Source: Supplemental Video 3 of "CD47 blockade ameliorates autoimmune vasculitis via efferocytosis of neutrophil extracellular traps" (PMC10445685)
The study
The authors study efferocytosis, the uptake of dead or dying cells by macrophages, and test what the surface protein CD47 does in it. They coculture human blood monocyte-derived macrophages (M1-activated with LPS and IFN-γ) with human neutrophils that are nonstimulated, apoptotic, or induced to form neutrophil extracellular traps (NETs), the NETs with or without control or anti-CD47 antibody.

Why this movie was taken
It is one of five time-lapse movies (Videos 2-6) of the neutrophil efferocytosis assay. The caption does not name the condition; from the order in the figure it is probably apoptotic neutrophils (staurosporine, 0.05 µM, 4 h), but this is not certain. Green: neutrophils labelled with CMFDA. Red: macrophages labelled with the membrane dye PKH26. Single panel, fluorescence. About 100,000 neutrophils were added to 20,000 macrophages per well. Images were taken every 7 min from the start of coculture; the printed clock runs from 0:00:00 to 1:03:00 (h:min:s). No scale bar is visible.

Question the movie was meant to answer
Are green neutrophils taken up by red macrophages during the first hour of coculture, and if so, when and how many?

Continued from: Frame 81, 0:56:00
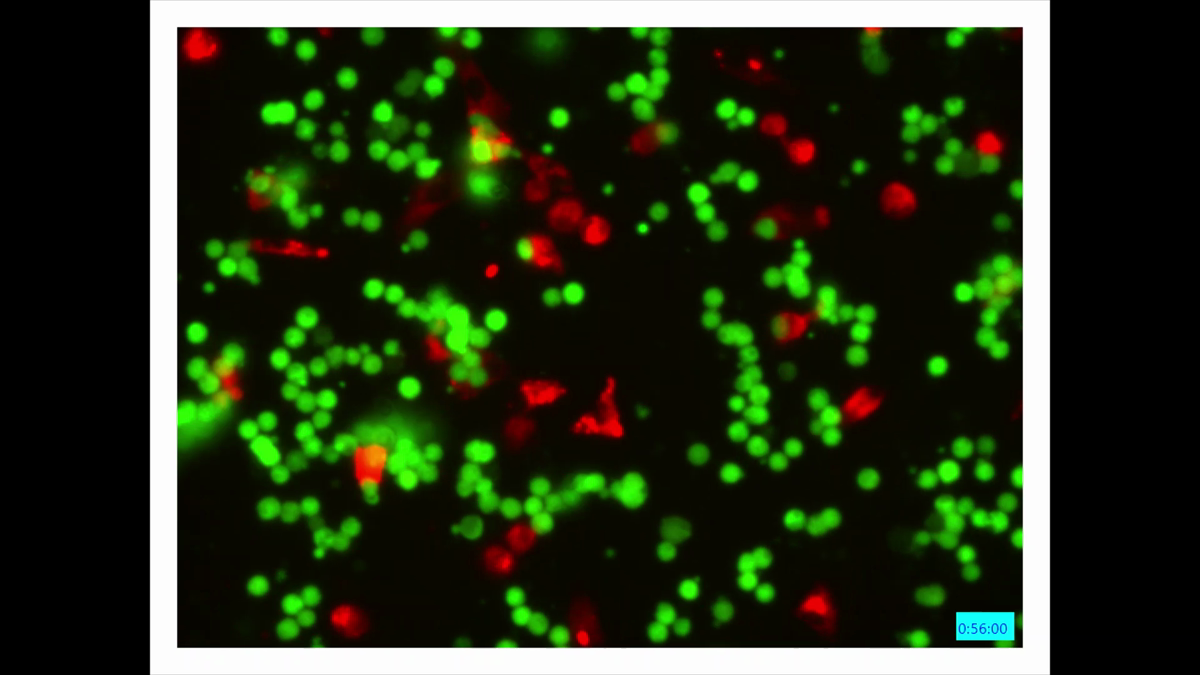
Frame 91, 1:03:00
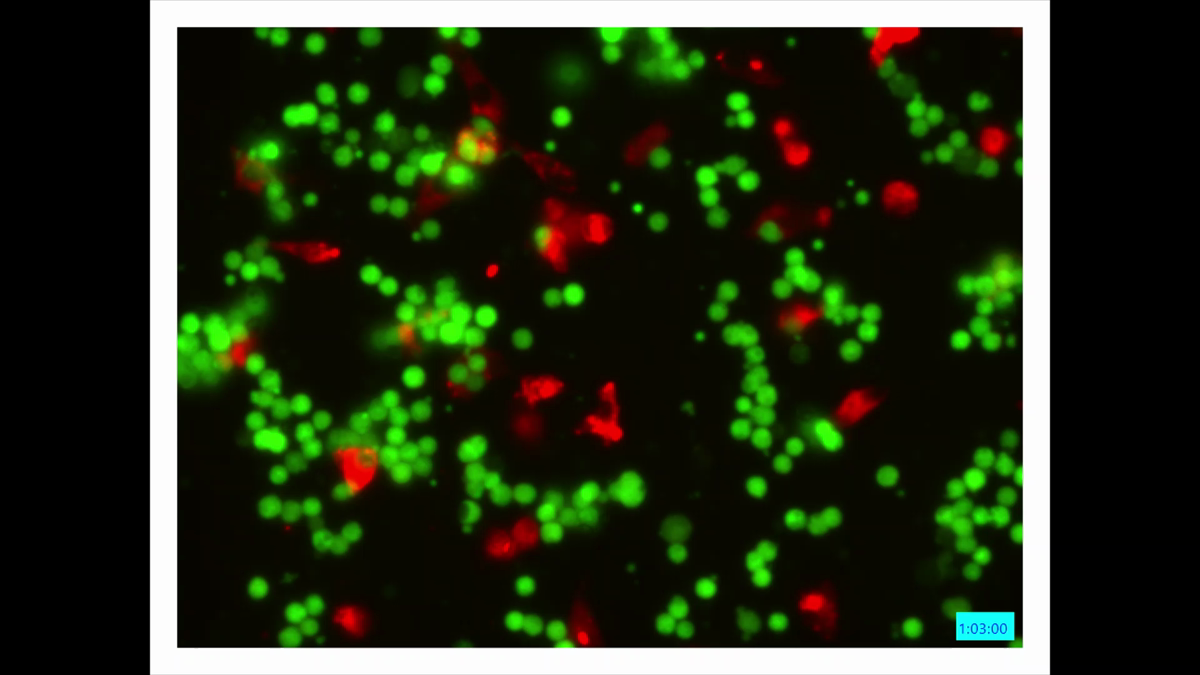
By the end of the first hour, a few macrophages have probably engulfed neutrophils while most prey remain outside. The upper-left macrophage now encloses two or three rounded CMFDA bodies within PKH26 borders, the best sign yet that one eater can take several; a brighter neutrophil stays just outside. In the lower-left macrophage, the blurred overlap has given way to a small, PKH26-rimmed compartment at its upper edge, slightly smaller than a neutrophil and with dim CMFDA inside. This is consistent with a phagosome or an unsealed cup, although a vacuole under stray signal is possible. Its two-lobed CMFDA body still lies outside the lower tip.

The far upper-left macrophage now shows a ring of PKH26 around a dark centre veiled by faint, diffuse CMFDA, while the distinct neutrophil of 56 min can no longer be recognised there. It may have been taken up and dimmed, or lost, since the dark centre could be the nucleus.

The right-hand macrophage has stretched, and its cargo is now a faint body at its edge, with about a third of its 28-min CMFDA. Dye loss, defocus or partial release could explain this, so digestion is not shown. The central macrophage keeps its neutrophil at its edge, but the upper-central one's neutrophil now lies mostly beside it, so that contact was weak.

Probable uptake therefore begins around 28 min. It is best supported in two macrophages and possible in two more, with sealing unproven.

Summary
Efferocytosis begins when a macrophage binds a neutrophil; an actin-driven cup then encloses the prey in a phagosome. From other work, exposed phosphatidylserine promotes this and CD47–SIRPα signalling restrains it; neither is visible here.

At 0:00 most neutrophils were separate from macrophages. Those in focus nearly doubled by 21–28 min as they settled. By 14 min macrophages had moved and reshaped, and a neutrophil overlapped the right-hand macrophage. PKH26 signal lined much of that neutrophil's edge at 21 min, and from 28 to 56 min it stayed with the macrophage as the cell turned and elongated, so it was probably cargo. Many other contacts broke.

The upper-left macrophage curved round several neutrophils from 28 min and enclosed two or three bodies at 1:03. Neutrophils gathered around the lower-left macrophage from 35 min, but a PKH26-rimmed compartment appeared in it only at 1:03. A neutrophil held by the far upper-left macrophage broke into smaller bodies from 42 min. Most neutrophils remained outside, and digestion was not demonstrated.

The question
Partly answered: some neutrophils are probably taken up. The best-supported uptake is in the right-hand macrophage: contact at 14 min, a likely cup at 21 min, and probable cargo from 28 min, moving with its host at 35, 42 and 49 min. By 1:03 that cargo is faint, so its fate is unknown. The upper-left macrophage (cup-like from 28 min, enclosed bodies by 63 min) is second. The lower-left (63 min) and far upper-left (42–56 min) macrophages are possible. My estimate is two to four macrophages of about 30 in view, and three to six neutrophils, a small minority of both populations. Stacking, 7-min gaps and a single projected view prevent proof of sealing or an exact count. One movie of uncertain condition cannot show CD47's effect.

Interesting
1. A central macrophage kept a neutrophil, flattened against its edge, from about 35 to 63 min without clear enclosure. This may be a stalled cup, with binding uncoupled from engulfment, possibly by CD47; in other cells SIRPα no longer recognises CD47 on apoptotic blebs (PMC9947010), so the brake could depend on how far the prey has died. I am moderately sure of the persistent contact, but unsure of the cause. Confocal imaging of actin and SIRPα, with and without anti-CD47, would test it.

2. Neutrophils, partly clumped at the start, gathered further into chains and clusters. Those lying against another rose from about a third to nearly two-thirds, against roughly 40% expected from random placement at the final density. Four sister movies ended at 17–43%. Drift plus stickiness could explain this, as could DNA strands or macrophage pulling. The clustering is clear; the mechanism is not. A DNA dye, DNase and macrophage-free wells would separate these.

3. Free neutrophils dimmed across the whole field, as they did in the four sister movies, so bleaching or dye leakage affects all prey. The right-hand cargo dimmed faster: from 35 to 56 min it lost about half its CMFDA, while stationary free neutrophils lost about a fifth. Phagosome acidification or dye breakdown could explain the excess, but so could defocus or a leaky corpse. I am moderately sure of the difference, from one cell. A pH-sensitive prey label, an impermeant DNA dye and neutrophil-only controls would distinguish these.

